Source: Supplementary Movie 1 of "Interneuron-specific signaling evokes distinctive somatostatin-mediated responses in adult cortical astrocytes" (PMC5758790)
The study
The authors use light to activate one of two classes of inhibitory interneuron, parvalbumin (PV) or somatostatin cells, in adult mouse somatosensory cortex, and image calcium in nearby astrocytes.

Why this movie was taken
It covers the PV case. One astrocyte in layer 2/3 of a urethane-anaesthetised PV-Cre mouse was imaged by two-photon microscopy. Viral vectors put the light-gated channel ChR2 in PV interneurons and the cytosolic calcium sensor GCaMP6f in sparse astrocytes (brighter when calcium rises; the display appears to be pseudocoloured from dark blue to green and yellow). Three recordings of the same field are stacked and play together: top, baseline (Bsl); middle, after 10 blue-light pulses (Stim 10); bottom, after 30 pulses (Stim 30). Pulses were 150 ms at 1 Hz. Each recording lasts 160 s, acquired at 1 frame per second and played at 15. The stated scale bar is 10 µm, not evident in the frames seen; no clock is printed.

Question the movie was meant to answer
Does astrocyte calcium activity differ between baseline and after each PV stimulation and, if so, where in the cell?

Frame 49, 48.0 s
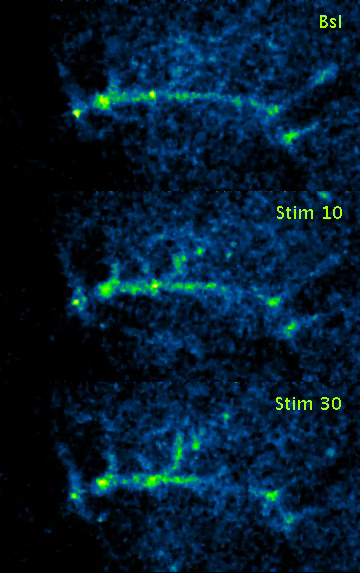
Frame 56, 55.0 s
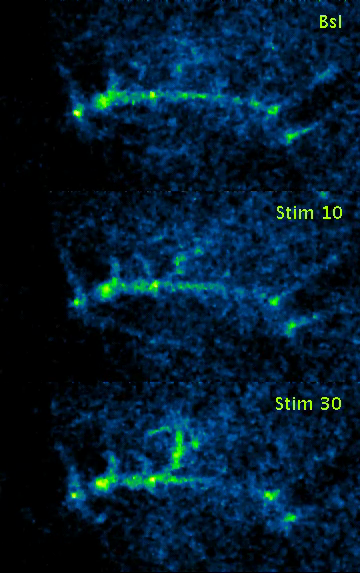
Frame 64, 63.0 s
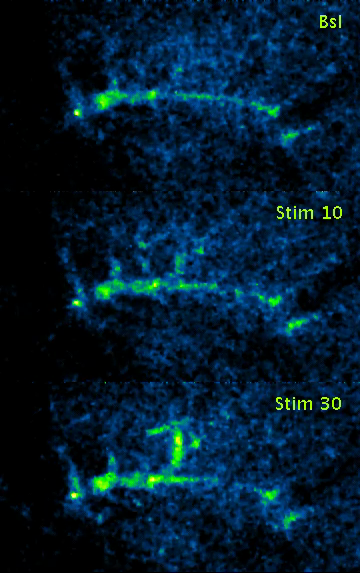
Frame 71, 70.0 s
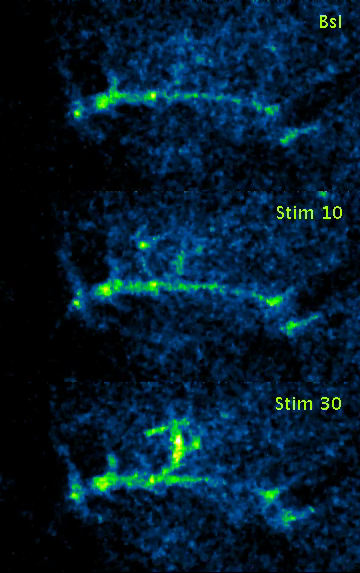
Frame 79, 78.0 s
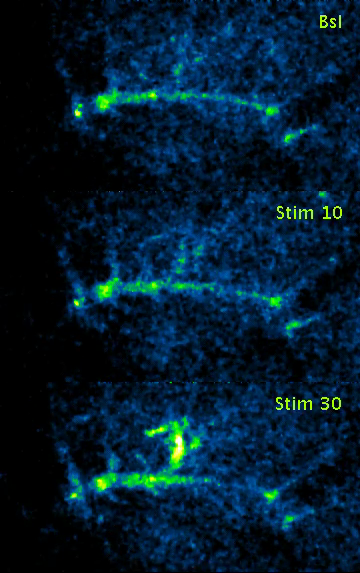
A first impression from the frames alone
A single branch stays calcium-raised for over 100 s with no cell-wide wave. Seen: the stem brightens from about 47 s, climbs to a plateau by about 85 s, peaks at 115-117 s, falls to a little over half its peak by 133 s and is still raised at 160 s. The main process gains only briefly and only near the junction. The same branch is faintly visible in Bsl and Stim 10, so it is at least partly in focus there. Established: many astrocyte microdomain events last seconds, so a plateau this long probably needs ongoing entry or repeated release balanced by clearance. Inference: one branch may act as a semi-autonomous unit that holds a memory of strong PV input after the pulses.

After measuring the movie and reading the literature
One astrocyte branch stays bright over 100 seconds
In one recording of one astrocyte in a living mouse, filmed after strong activation of nearby inhibitory neurons, a single side branch stayed bright for more than 100 seconds while the rest of the cell rose much less; responses this long are already known in astrocytes, and whether the neurons caused this one is untested.

No available test can show that PV cells caused this event: there is one Stim 30 trial, no light-only trial and no structural marker. What can be seen is this. In 1 of 1 Stim 30 recording, one side branch of one astrocyte brightens and stays bright to the end. In approximate display units the stem goes from 86 to 217, climbing from about 46 s, peaking at 117 s, keeping half its gain at 133 s and 56% at the end. The same place sits at 79 +/- 6 in baseline and Stim 10. Its twigs follow it (r = 0.96). A detector for pixels raised over 60 s finds 896 in Stim 30, mostly in the branch region, and none in the baseline or Stim 10 panel.

Several measurements cut against a self-contained branch. The branch was slightly raised from the start. Left shaft and soma also rise, peaking at 64-76 s, and stay about half-raised. The far right end peaks at 115 s, close to the stem's 117 s, and then falls too. Focus and position change a little during the first 80 s, across the onset. The display is clipped and smoothed over several seconds. Against focus as the main cause, a return towards the baseline plane predicts a dim stem, and the late fall comes while left soma and left spot rise slightly.

The SST movie, another cell, also has process sites raised for about 90-110 s after stimulation. This is 1 of 2 other movies and says nothing about PV. Its baseline panel is displayed too darkly to be a fair negative.

The paper counts sites, peaks and amplitudes using a local baseline that reduces slow changes. Fig. 1b, the same cell, plots a slow soma rise and at most a slight slow rise in one proximal trace, with no branch plateau. Pooling the branch with the shaft may be part of the reason, but does not fully account for the difference.

Long-Lasting responses above 70 s are already a named class, about 6% of ATP-evoked responses in astrocyte processes in slices, and brief GABA raises cortical astrocyte activity for minutes. What is left as new is one in vivo example after PV stimulation. The idea of a memory of PV input is not supported: no second input is tested on the branch, and the paper finds weaker responses to the second PV stimulation. Measuring event duration branch by branch in the authors' recordings, including their no-light controls, would settle whether this is evoked or rare and spontaneous.

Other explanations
Not mutually exclusive.
1. Focus or position change as main cause: about 12%; likely contributor in the first minute. For: the onset at about 46 s falls within the interval when focus and x position change. Against: a return towards the Bsl plane predicts a stem near 79, not 217; the 120-133 s fall comes with left knot +7 and left spot +10, and with stable correlation.
2. Spontaneous event, not caused by PV stimulation: about 40%. For: onset is about 46 s into a recording made after the pulses, and 1 trial only. Against: 0 long events in 1 Bsl and 1 Stim 10 panel of this cell, a weak sample.
3. Repeated rises merged by smoothing: about 40% as the nature of the plateau. For: humps in the stem series near 62, 75, 85 and 117 s. Against: smoothed stem stays above half-peak from 62 to 160 s.
4. Local maximum of a cell-level slow rise: about 35%. For: left soma, left shaft and far-right end also rise; Fig. 1b has a slow soma rise. Against: left knot peaks at 64 s and declines while the branch climbs; late correlation -0.38.
5. Laser-evoked activity or damage: about 5%. Supp. Fig. 12 legend reports no response to repeated scans (text only).

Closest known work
NEAREST: PMC5660282 (opened). Defines Long-Lasting astrocyte responses as raised for more than 70 s; 5.88% of responses in large processes, 6.67% in small processes, 18.18% in somas. Their model loses Plateau and Long-Lasting responses when store-operated entry is blocked. Same: duration class and location in processes. Differs: focal ATP in slices. Left as new: one in vivo example after PV stimulation, with a branch brighter and longer-rising than its soma.
PMC11062919 (opened): brief local GABA or glutamate raises cortical astrocyte activity often for 2.5 min, with event duration unchanged. Differs: more events, not one sustained branch.
PMC9102536 (opened): SST stimulation in slices; microdomain activity lasts into recovery, proximal processes return to basal.
PMC8216559 (opened): review; no matching event in the passages read.
PMC5057345: not available; title on long-lasting GABA-evoked oscillations known only from citations.

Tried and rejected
Frozen or spliced frames: none found; smallest differences recur every 30 frames, consistent with video keyframes. Bleaching or global brightness: background flat. Focus alone: rejected as main cause, not as contributor. Wave from shaft to branch or the reverse: no reliable order; half-rise 60-72 s in most of the branch, up to 87 s at the left-twig tip, 82 s at the base, 55-73 s along most of the shaft. Claim that the late fall is confined to the branch: dropped, because the far-right end and the junction also fall. Claim of absence from all Bsl panels: narrowed to Movie 1, because the other Bsl panels are dark.

